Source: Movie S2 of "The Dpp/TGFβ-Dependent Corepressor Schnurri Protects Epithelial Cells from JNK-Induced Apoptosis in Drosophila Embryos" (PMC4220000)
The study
The authors use living and fixed Drosophila embryos to examine how JNK and Dpp signalling act together in the epidermis during dorsal closure, the stage when the epidermis of the two sides normally moves over a gap on the back of the embryo towards the dorsal midline. Schnurri (shn) is a transcriptional repressor that works downstream of Dpp.

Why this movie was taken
To follow the epidermis live with and without schnurri. Left panel, labelled Control: a schnurri heterozygote. Right panel, labelled shn mutant: a schnurri mutant. Both carry spider-GFP (green), which marks cell outlines. Live confocal imaging, lateral view, anterior to the left and dorsal at the top. Each panel has its own clock in minutes: about 10 to 473 min in the control and 11 to 496 min in the mutant, so frames are several minutes apart and the two clocks do not match exactly. No scale bar is visible in the frames seen.

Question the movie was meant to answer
How do the dorsal side and the epidermis change over time in each embryo, and do the two genotypes differ?

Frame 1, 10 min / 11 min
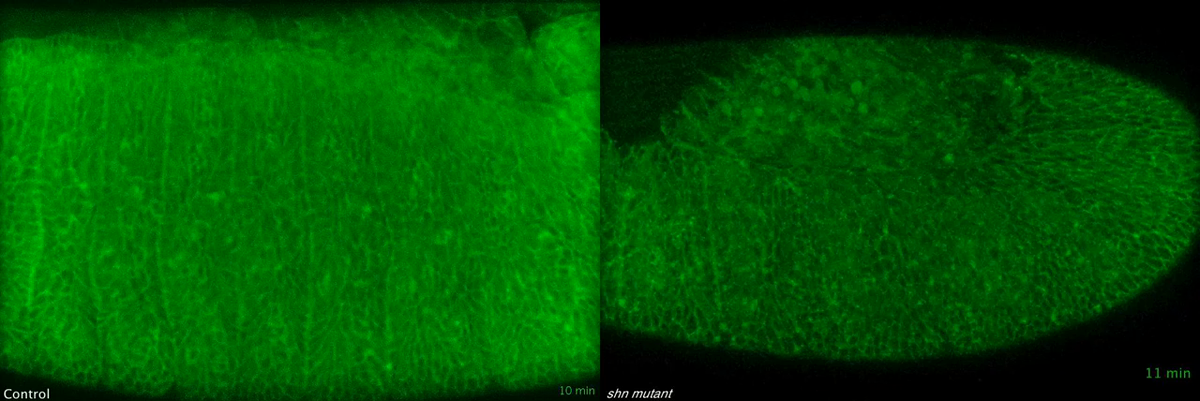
The epidermis of each flank is a one-cell-thick sheet bordering the dorsal gap, which the amnioserosa normally fills. In wild-type embryos, closure combines amnioserosa contraction, an actomyosin cable in the leading-edge row of epidermal cells, and dorsoventral stretching of the flank cells, before filopodia zip the two sides together. JNK is active in the leading edge and switches on dpp there. Secreted Dpp then signals to the flank cells, where Schnurri, with Mad and Medea, represses targets such as brinker. Removing Schnurri therefore takes away the repressive arm of Dpp signalling, and the movie asks whether the epidermis can still advance and hold together.

In the control, spider-GFP outlines a continuous sheet, with many upper flank cells drawn out dorsoventrally and an orderly border near the dorsal side, so closure is probably under way. The mutant sheet is continuous laterally, but its dorsal border is ragged and sits around a broad gap. Posterior cells stretch toward this gap, suggesting they are under tension. Rounded bodies lie within it; they could be amnioserosa cells, detached or dying cells, or underlying tissue, since an outline marker cannot tell these apart. The darker anterior part may be exposed yolk or tissue below focus. The two embryos may also differ in stage and viewing angle.

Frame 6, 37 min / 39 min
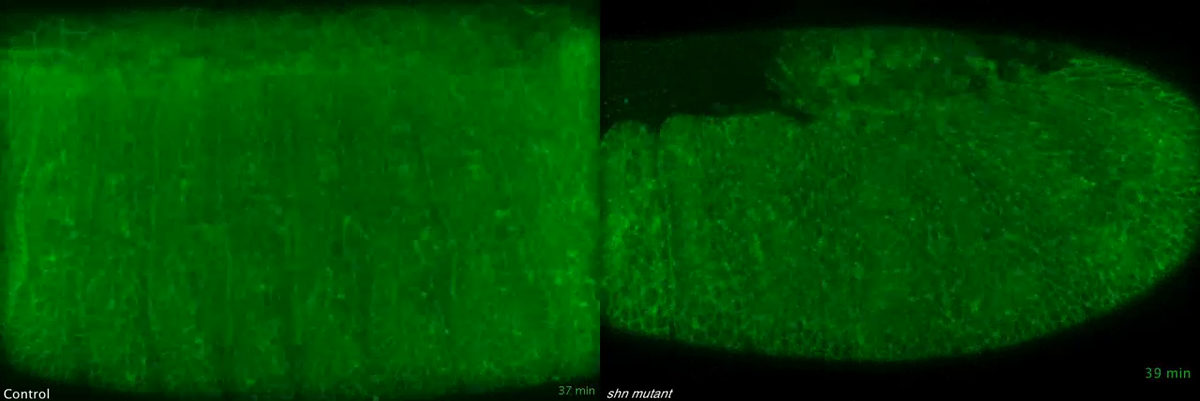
In the mutant, the tissue filling the dorsal gap is losing its attachment to the epidermis. At 16 min a slit opens along the anterior flank border and another gap appears near the posterior rim; by 39 min the covering tissue has withdrawn posteriorly into a smaller clump while the flank slides the other way, anteriorly by about a tenth of its visible length. This opposed movement fits torn amnioserosa recoiling under its own contractility. In embryos lacking the JNK kinase Hemipterous or the integrin Myospheroid, amnioserosa also tears from the leading edge, then rounds up and dies (PMC10803605). Here, death of leading-edge cells could equally be what breaks the junction; an outline marker cannot show it.

The freed epidermis does not collapse. Its border smooths and lies slightly further dorsally, but flank cells far from it, most clearly anteriorly, move dorsally too, so rolling or a shift of the whole sheet is more likely than pulling at the edge. The weak point is probably the amnioserosa–epidermis junction, not cohesion within the flank.

The control stays continuous. Its posterior rim moves anteriorly and dorsally and the irregular dark area there shrinks, consistent with the end of germ-band retraction or early closure.

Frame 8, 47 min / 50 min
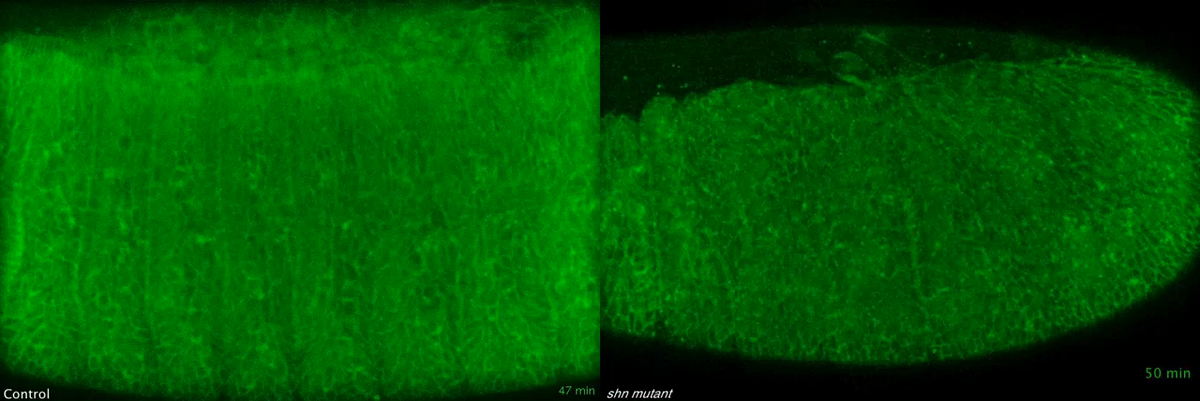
The mutant embryo has now lost almost all visible tissue covering its dorsal gap. The withdrawn clump thins and fades by 44 min, and by 50 min only a few folded strands remain, still attached to the middle of the epidermal border. Small specks lie over the dark area, which probably is exposed yolk. Recoil alone would leave a compact mass, so the amnioserosa is probably also breaking up or dying, as amnioserosa does after detaching in integrin mutants (PMC10803605). Part of it could instead have sunk below the imaged depth or turned over the dorsal edge.

The epidermis stays cohesive without this partner. Its free border lies further dorsally, with shallow scallops, but cells throughout most of the flank have moved dorsally as well, by roughly 6–10% of the embryo's height. The embryo is therefore probably rolling, or the whole sheet shifting, so this is not evidence of closure.

In the control, large-celled tissue, probably amnioserosa, still spans the dorsal side and the flank cells remain drawn out dorsoventrally. The front lies slightly higher anteriorly but slightly lower mid-body, so there is no overall advance yet. A small dark patch near the posterior rim shows no clear tear.

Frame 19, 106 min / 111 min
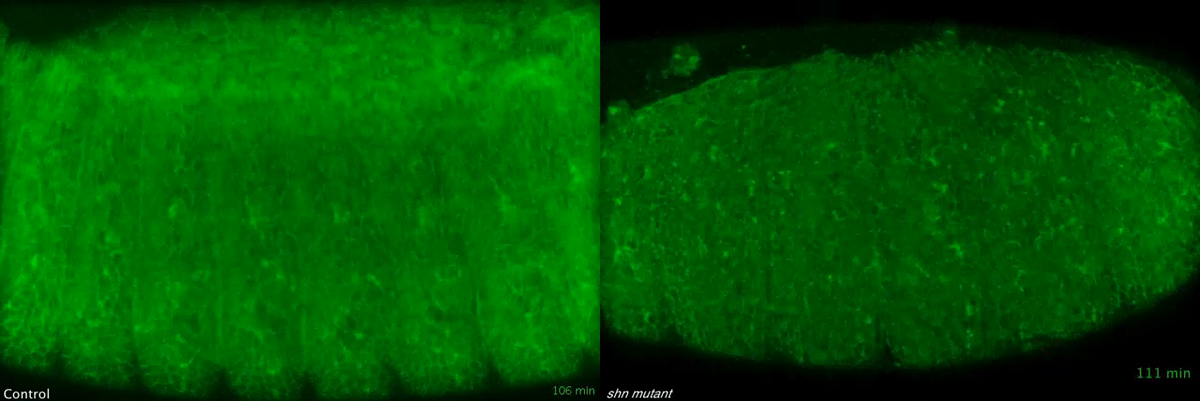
The mutant epidermis is turning dorsally as a cohesive sheet now that its dorsal partner has gone: the last folded strands have disappeared by 61 min. The border comes to lie near the embryo's dorsal outline in the middle and posterior, leaving mainly an anterior wedge. However, middle and posterior flank cells travel dorsally by about 15–24% of the embryo's height, at least as far as the border itself. The embryo is therefore mostly rolling, and the narrowing gap is not evidence that the edge is closing. The flank also keeps sliding anteriorly, which carries a deep anterior cleft out of view. By 89 min the anterior border is a smooth, sloping arc, later edged by a thin bright line. An actomyosin cable could produce this, and the cable does persist after amnioserosa detaches in integrin mutants (PMC10803605), but a curled edge could look similar. The rounded bodies outside the border could be cell remnants or hemocytes.

The control rolls the opposite way, so a broad strip of probable amnioserosa comes into view above a bright epidermal front, and a curved posterior rim appears where the tail epidermis meets it. Ventral segmental grooves deepen. Closure still has far to go: the strip spans about a fifth of the visible height.

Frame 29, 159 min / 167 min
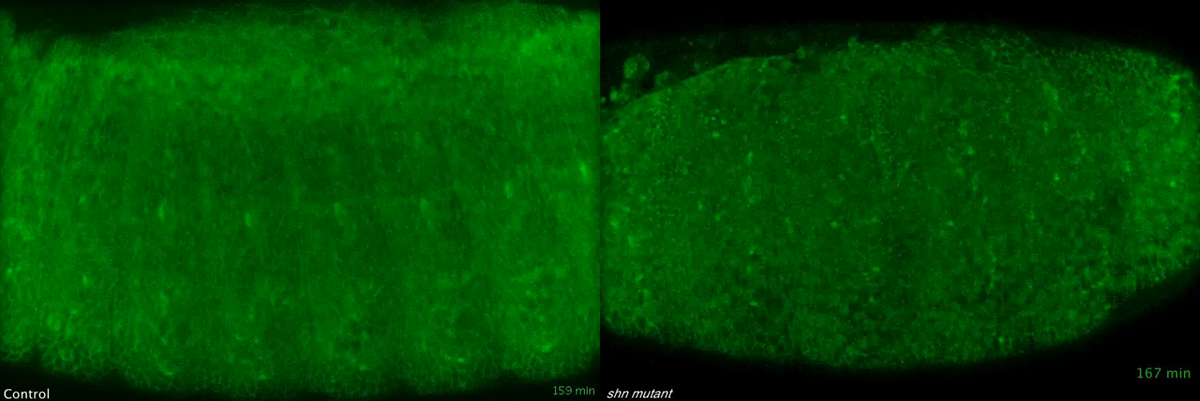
The mutant epidermis makes no real progress towards closure, although it still holds together. Its smooth anterior border stays in nearly the same sloping arc, leaving the wedge open, while cells across the flank below keep moving dorsally by about 8–18% of the embryo's height, most in the mid-flank and ventral flank and least near the border. That profile fits an embryo rolling with its dorsal border already close to the visible edge. A small cleft in the border flattens by 150 min. Edge tension could round the border without drawing it to the midline, though no recoil test shows that tension.

Rounded bodies with bright inclusions gather along this border and change position and number between frames, so they could be hemocytes clearing debris or drifting dead cells.

The control, by contrast, is closing. Its epidermal front rises over the strip of probable amnioserosa while the ventral flank moves slightly the other way. Rolling cannot do this, so the upper flank must be advancing or stretching. The posterior rim also moves anteriorly, shortening the strip from behind. A row of bright foci, about one per segment, persists along the flank, probably marking sensory organs or other segmental structures; the mutant shows no such clear row.

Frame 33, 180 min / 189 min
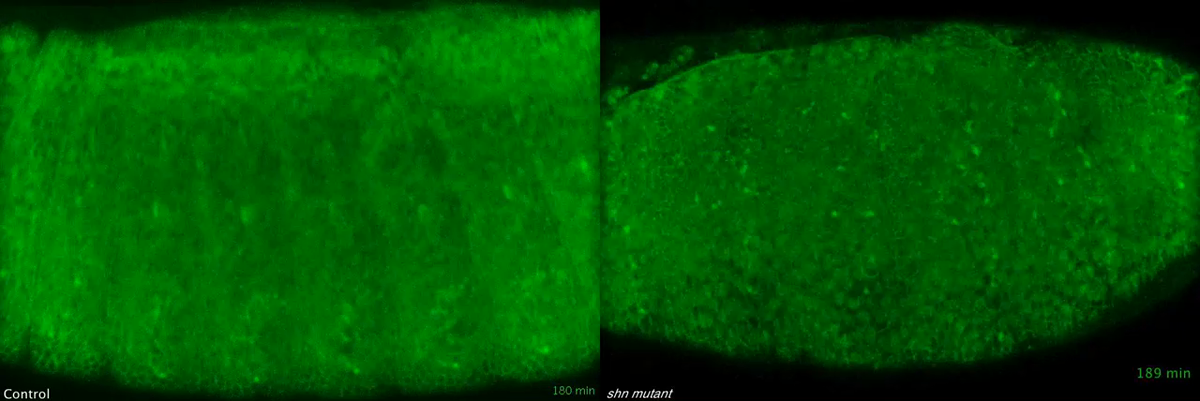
The mutant flank shifts slightly dorsally anteriorly but gains no ground on the midline. Between 167 and 189 min the anterior border and the flank cells below it rise together by only 2–3% of the embryo's height, while the posterior flank barely moves. The wedge narrows but stays open. Slow rolling or tilting explains this better than crawling at the edge. The bright line along the border now runs farther back, consistent with a tensile cable or a curled margin, and the sheet shows no tear.

The rounded bodies outside the border rearrange within minutes and end up strung close along it. That suits migrating hemocytes or loose cells carried by fluid better than remnants fixed to the edge. Bright foci also stand out more across the mutant flank, without the control's tidy row; they could be disordered sensory organs, dying cells or a change in focus.

The control keeps closing. Its front rises farther, the strip of probable amnioserosa narrows to little more than half its width at 106 min, and a notch marks where the posterior rim meets the front, farther anterior than before. That is the pattern expected when the gap shortens from its posterior end. A faint oval outline beneath is perhaps gut.

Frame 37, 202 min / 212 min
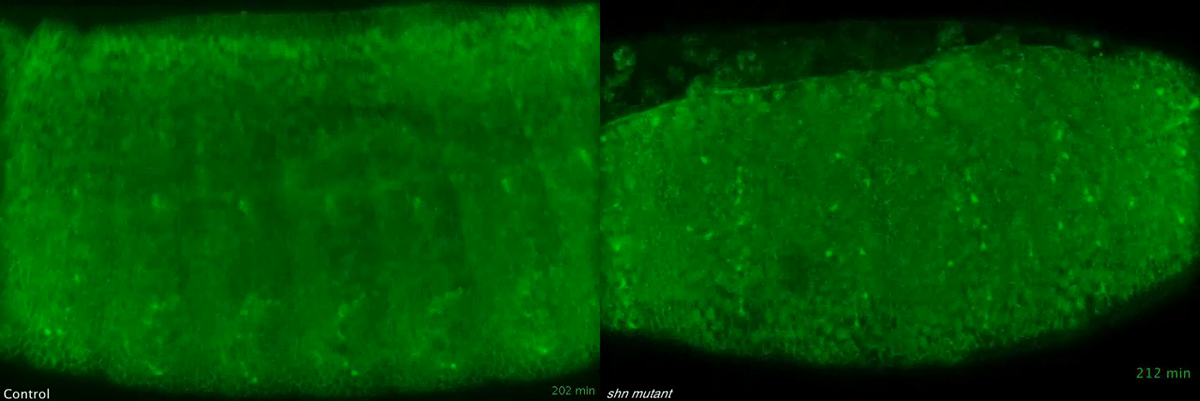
The mutant border has now reversed: between 189 and 212 min it shifts ventrally along most of its length, reopening the gap behind the anterior wedge. Foci deep in the flank move ventrally by about as much as the nearby border, roughly a tenth of the embryo's height, so the sheet moves as a unit rather than peeling back at its edge. That favours rolling of the embryo, though whole-flank retraction is possible. The edge line persists in stretches and no tear appears.

The exposed gap holds rounded, often vacuole-filled cells that rearrange and sometimes press against the border. Their texture suits hemocytes engulfing debris, but dying amnioserosa could look similar. Some foci now align in dorsoventral columns, probably segment-boundary or sensory-organ cells, suggesting segmental patterning persists.

The control front is nearing the dorsal outline. The strip of probable amnioserosa above it narrows further, to a thin band, as upper flank cells continue dorsally while the ventral flank hardly moves, which is active advance or stretching rather than rolling. The posterior notch moves anteriorly and evens out as the rim merges with the front. The oval outline gives way to a broad arch, probably an underlying gut loop.

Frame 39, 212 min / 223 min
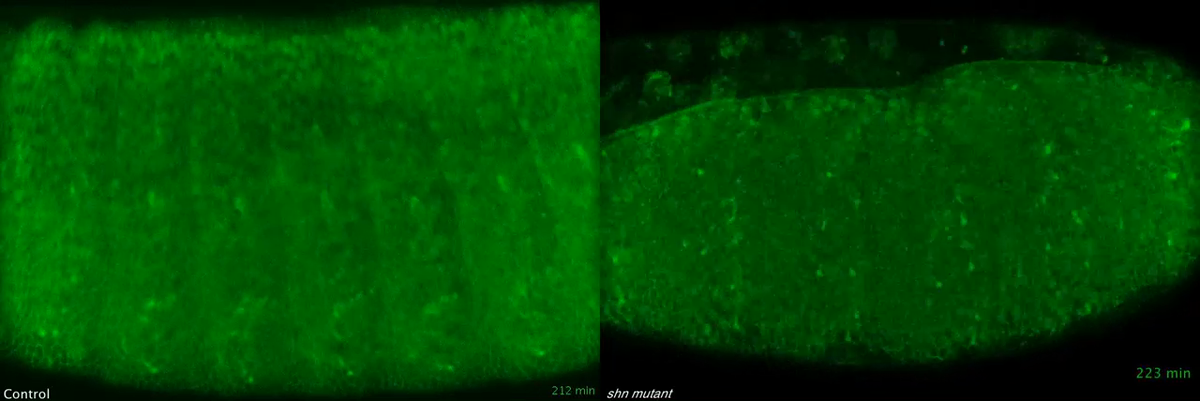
The mutant flank is still moving ventrally as one sheet, which widens the exposed dorsal gap. Between 212 and 223 min, foci well inside the flank shift ventrally by about as much as the nearby border, while the ventral outline of the embryo hardly moves. That strengthens the case for rolling inside the eggshell over peeling at the edge. As the back turns into view, it holds only loose vacuolated cells and no continuous sheet, so the amnioserosa has really been lost rather than merely turned away. The posterior lobe acquires a smoother, line-edged margin and a clearer step separates it from the middle border, consistent with edge tension or a newly visible curled rim.

Vacuolated cells spread along the gap instead of staying clustered anteriorly, which suits motile hemocytes or cells carried by fluid. Rounded bodies just inside the step could be hemocytes beneath the epidermis or dying cells.

The control's epidermis has almost reached the dorsal outline by 212 min: only a sliver of the strip that separated them remains mid-body, and the outline becomes gently scalloped by segments. This flank has therefore covered the visible part of the gap. Its deep arch fades, consistent with gut movement or a focus shift.

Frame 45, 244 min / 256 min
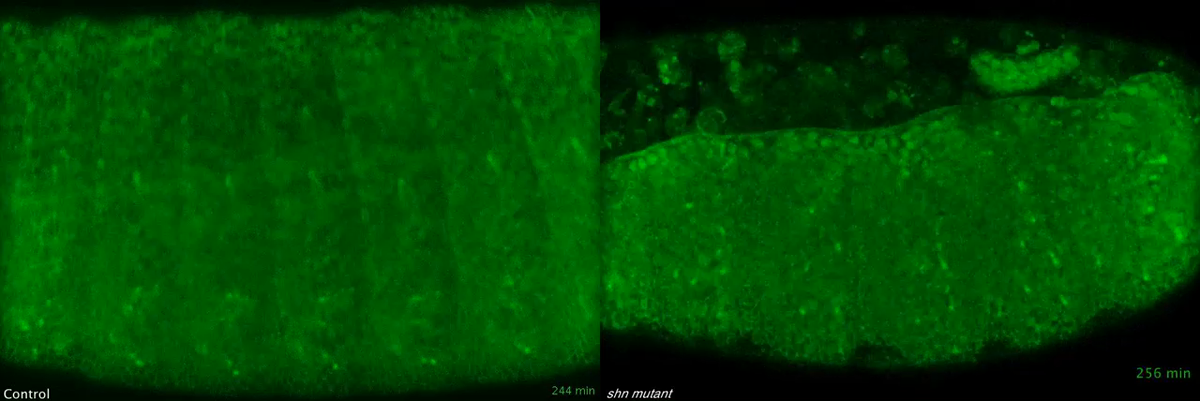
The mutant's open back now exposes what is probably an internal organ. A curved band of closely packed rounded cells comes into view in the posterior gap by 239 min, where only a diffuse patch was visible before, and sharpens into a crescent by 256 min. Its compact, ordered edge suggests gut rather than loose hemocytes; a clump of dying cells is possible. Its rapid appearance could reflect gut movement, rolling or a focus shift, so it does not prove herniation.

The flank continues to shift ventrally: posterior foci travel about as far as the nearby border, again favouring rolling over edge retraction. A rounded lobe becomes visible at the posterior end of the border, perhaps tail epidermis turned into view. Vacuolated cells become more conspicuous across the gap, yet the epidermis shows no tear.

In the control, segmented epidermis now forms the dorsal outline itself: the last sliver of uncovered tissue has gone and segmental grooves run up to the edge by 234 min. That is consistent with completed closure, though the midline seam lies beyond this view. The whole flank then drifts dorsally, through rolling or continued tissue movement.

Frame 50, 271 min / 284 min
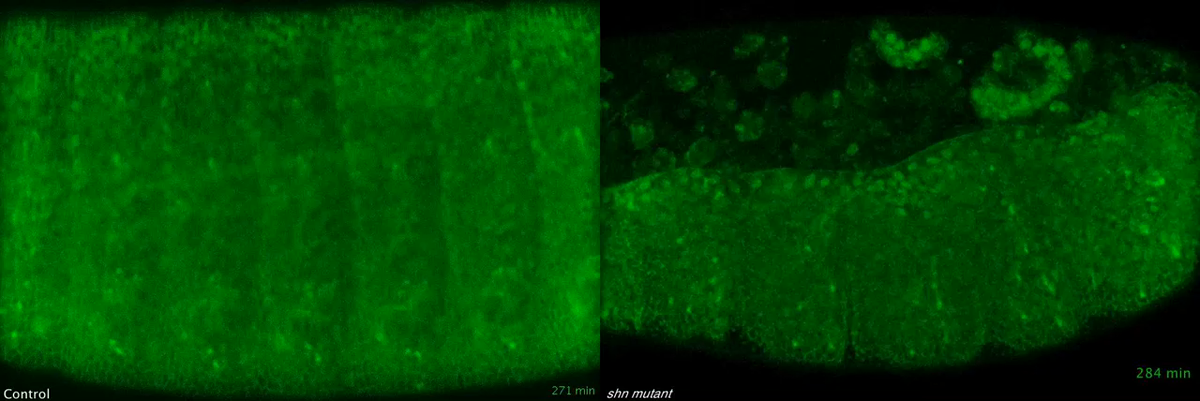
The mutant's exposed interior now looks more like a gut tube: the posterior crescent of packed rounded cells grows an arm at its posterior end by 273 min and becomes a nearly closed ring around a dark centre by 284 min. A wall around a lumen fits gut epithelium better than a clump of dying cells. A second cell group appears just anterior to it by 267 min and becomes its own arc, perhaps another loop. Gut movement or embryo rolling could bring both into the imaged plane, so new growth or herniation is not shown.

The flank continues ventrally along its whole border, with foci inside it, again favouring rolling. A ventral groove deepens mid-body, while the sheet stays untorn. Most vacuolated cells rearrange within minutes, but one rounded cell stays beside the anterior border and descends with it, perhaps adhering there; this population may therefore be mixed.

The control stays continuous; its posterior grooves sharpen slightly and its flank foci dim and drift a little dorsally.

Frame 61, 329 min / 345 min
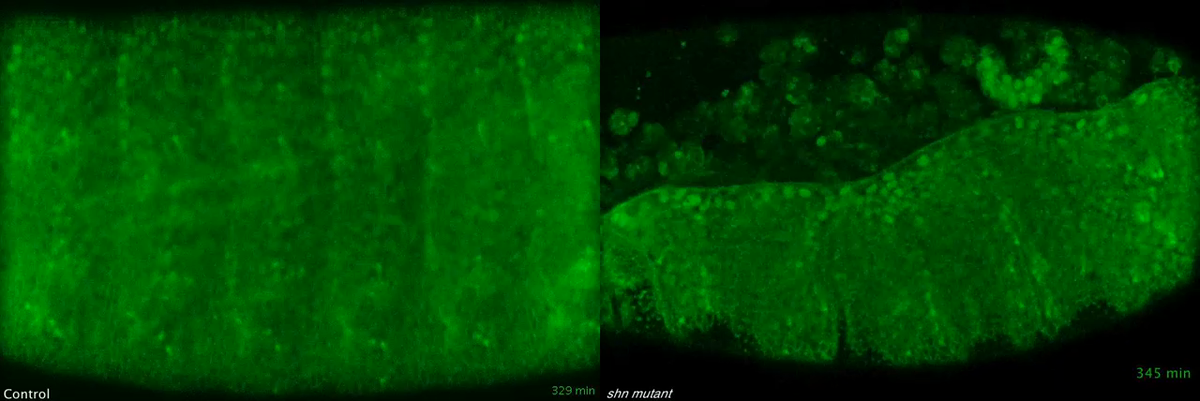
The mutant flank stops moving as one sheet. Its anterior border keeps sinking slowly while the posterior border holds or rises slightly, and foci in the posterior flank barely move. Rolling alone, which I favoured earlier, no longer explains this; tilt or local deformation of the epidermis must contribute. The border line becomes nearly continuous, consistent with edge tension or a curled rim. Ventral epidermis puckers into deeper folds, with ragged gaps from about 312 min, perhaps through contraction or surface turning out of focus.

Rounded cells just inside the border now form a more orderly row. They could be heart-lineage cells beneath the epidermis, although dying edge cells remain possible. The gut-like ring opens into a cup while its wall stays compact, and the second arc comes and goes, as expected for a moving tube. Vacuolated cells crowd the gap.

The control remains continuous; columns of foci sharpen along its segment borders, and faint longitudinal bands appear mid-flank, perhaps tracheae or gut.

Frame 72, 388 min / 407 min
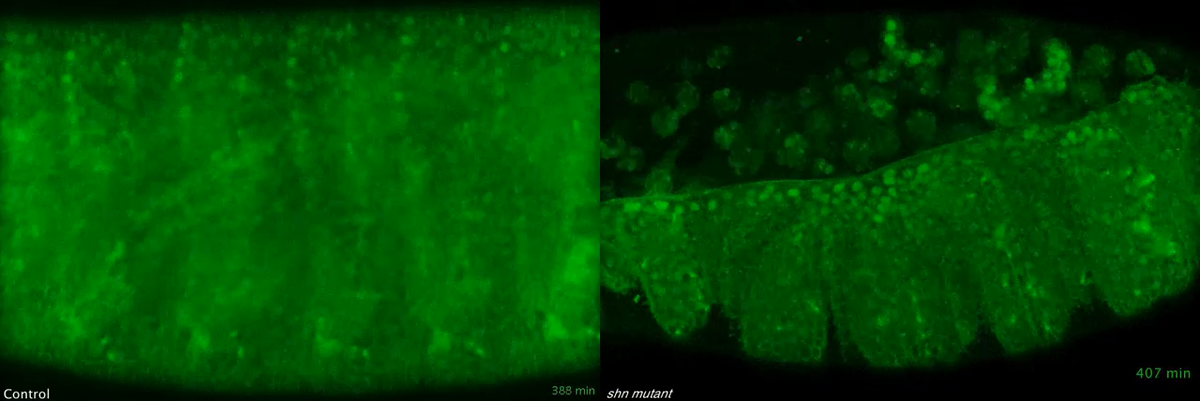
The mutant flank is deforming along its segments: ventrally, the puckers open into wedge-shaped gaps, most clearly from 379 min, separating rounded, roughly segment-sized lobes. Contraction along deepening segmental grooves could do this, though part of each groove may simply curve out of focus; torn edges cannot be confirmed.

Dorsally, the posterior half of the border sinks while the middle holds, so the earlier step straightens into a long slope still edged by a thin line. A tense edge would straighten this way, but tilt could contribute, and the gap stays open. The round cells beneath the border persist and form a broader cluster mid-body. Above, a second string of packed cells emerges by 368 min and persists, while the cup's wall becomes uneven and partly broken, consistent with gut shifting through the imaged plane.

The control stays continuous as its segmental columns drift anteriorly. Its longitudinal bands tilt obliquely relative to those columns, favouring a moving gut loop over tracheae.

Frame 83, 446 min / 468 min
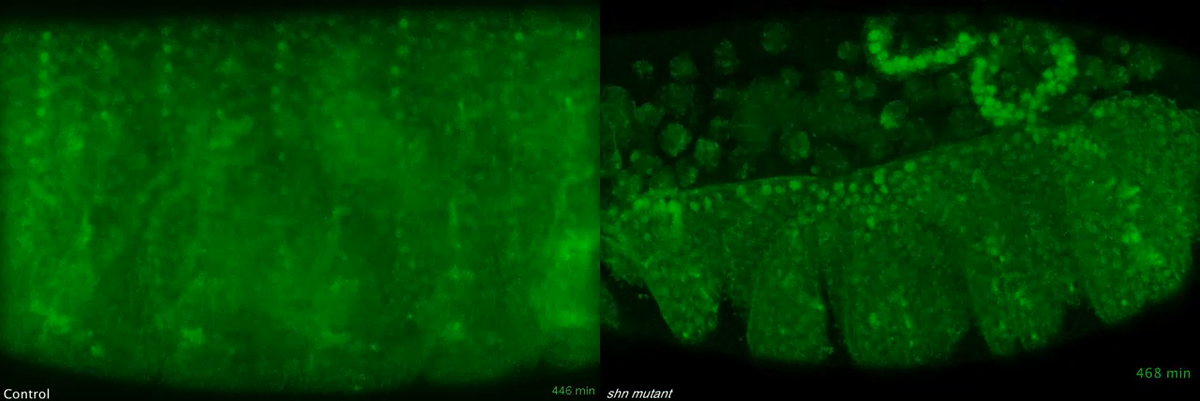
The mutant's exposed gut now holds a more stable shape. The cup closes to an almost complete ring by 418 min, its wall becomes more continuous again by 446 min, and the second string extends into a curved arc by 429 min. Two walls, each of compact rounded cells, support sections through gut loops. The earlier broken wall therefore probably reflected movement through the imaged plane rather than breakdown. A short chain of cells joins the ring to the epidermal border from 418 min onward; this could be adhesion or simple overlap in depth.

The flank barely advances: its middle border holds, the anterior end lifts slightly, and the posterior part sinks and rounds off by 468 min. This local change fits slow deformation or tilt, not closure. Ventral clefts widen, especially anteriorly, as lobes narrow, while the cell row beneath the border persists and vacuolated cells keep rearranging.

The control stays continuous. Its columns drift anteriorly, and fine wavy lines become clearer mid-flank, possibly tracheal branches.

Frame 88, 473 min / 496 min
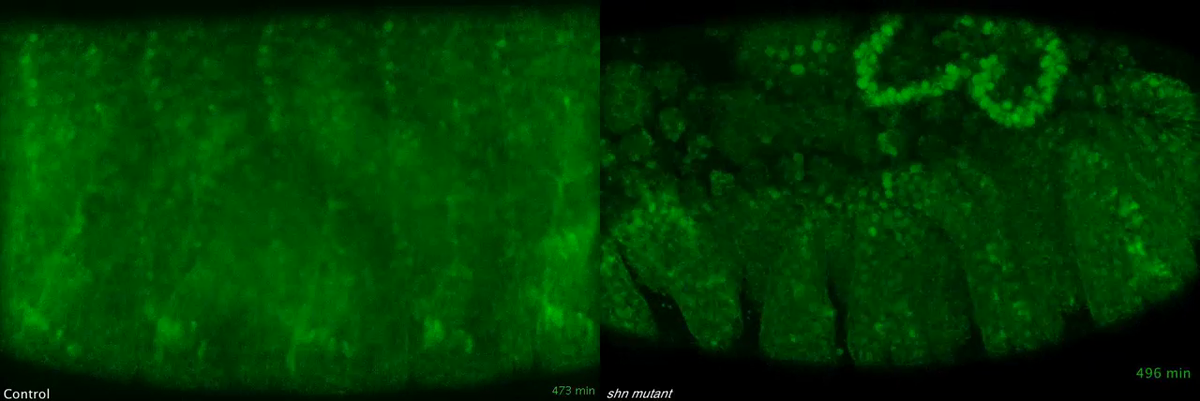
The mutant ends with its back open and its flank sinking again. Between 468 and 496 min the border and foci in the posterior flank shift ventrally together, again favouring rolling or whole-sheet movement over peeling at the edge. Ventral clefts lengthen dorsally, especially anteriorly, and a dark band deepens behind the middle lobes, so folding along segmental grooves probably continues. The smooth edge line breaks up from about 485 min, perhaps through relaxing tension. However, the row beneath it and nearby vacuolated cells dim too, so a focus shift is at least as likely.

The gut-like walls keep their compact cells, and the arc nearly meets the ring, consistent with loops of one tube. The ring now stands clear of the epidermis, making firm adhesion less likely. A finely ridged patch appears dorsal to the posterior lobe, probably tail epidermis turning into view.

The control remains closed as far as this view shows: segmented epidermis still forms the whole dorsal outline, its columns drift anteriorly and its deep bands fade. The midline seam itself lies out of sight.

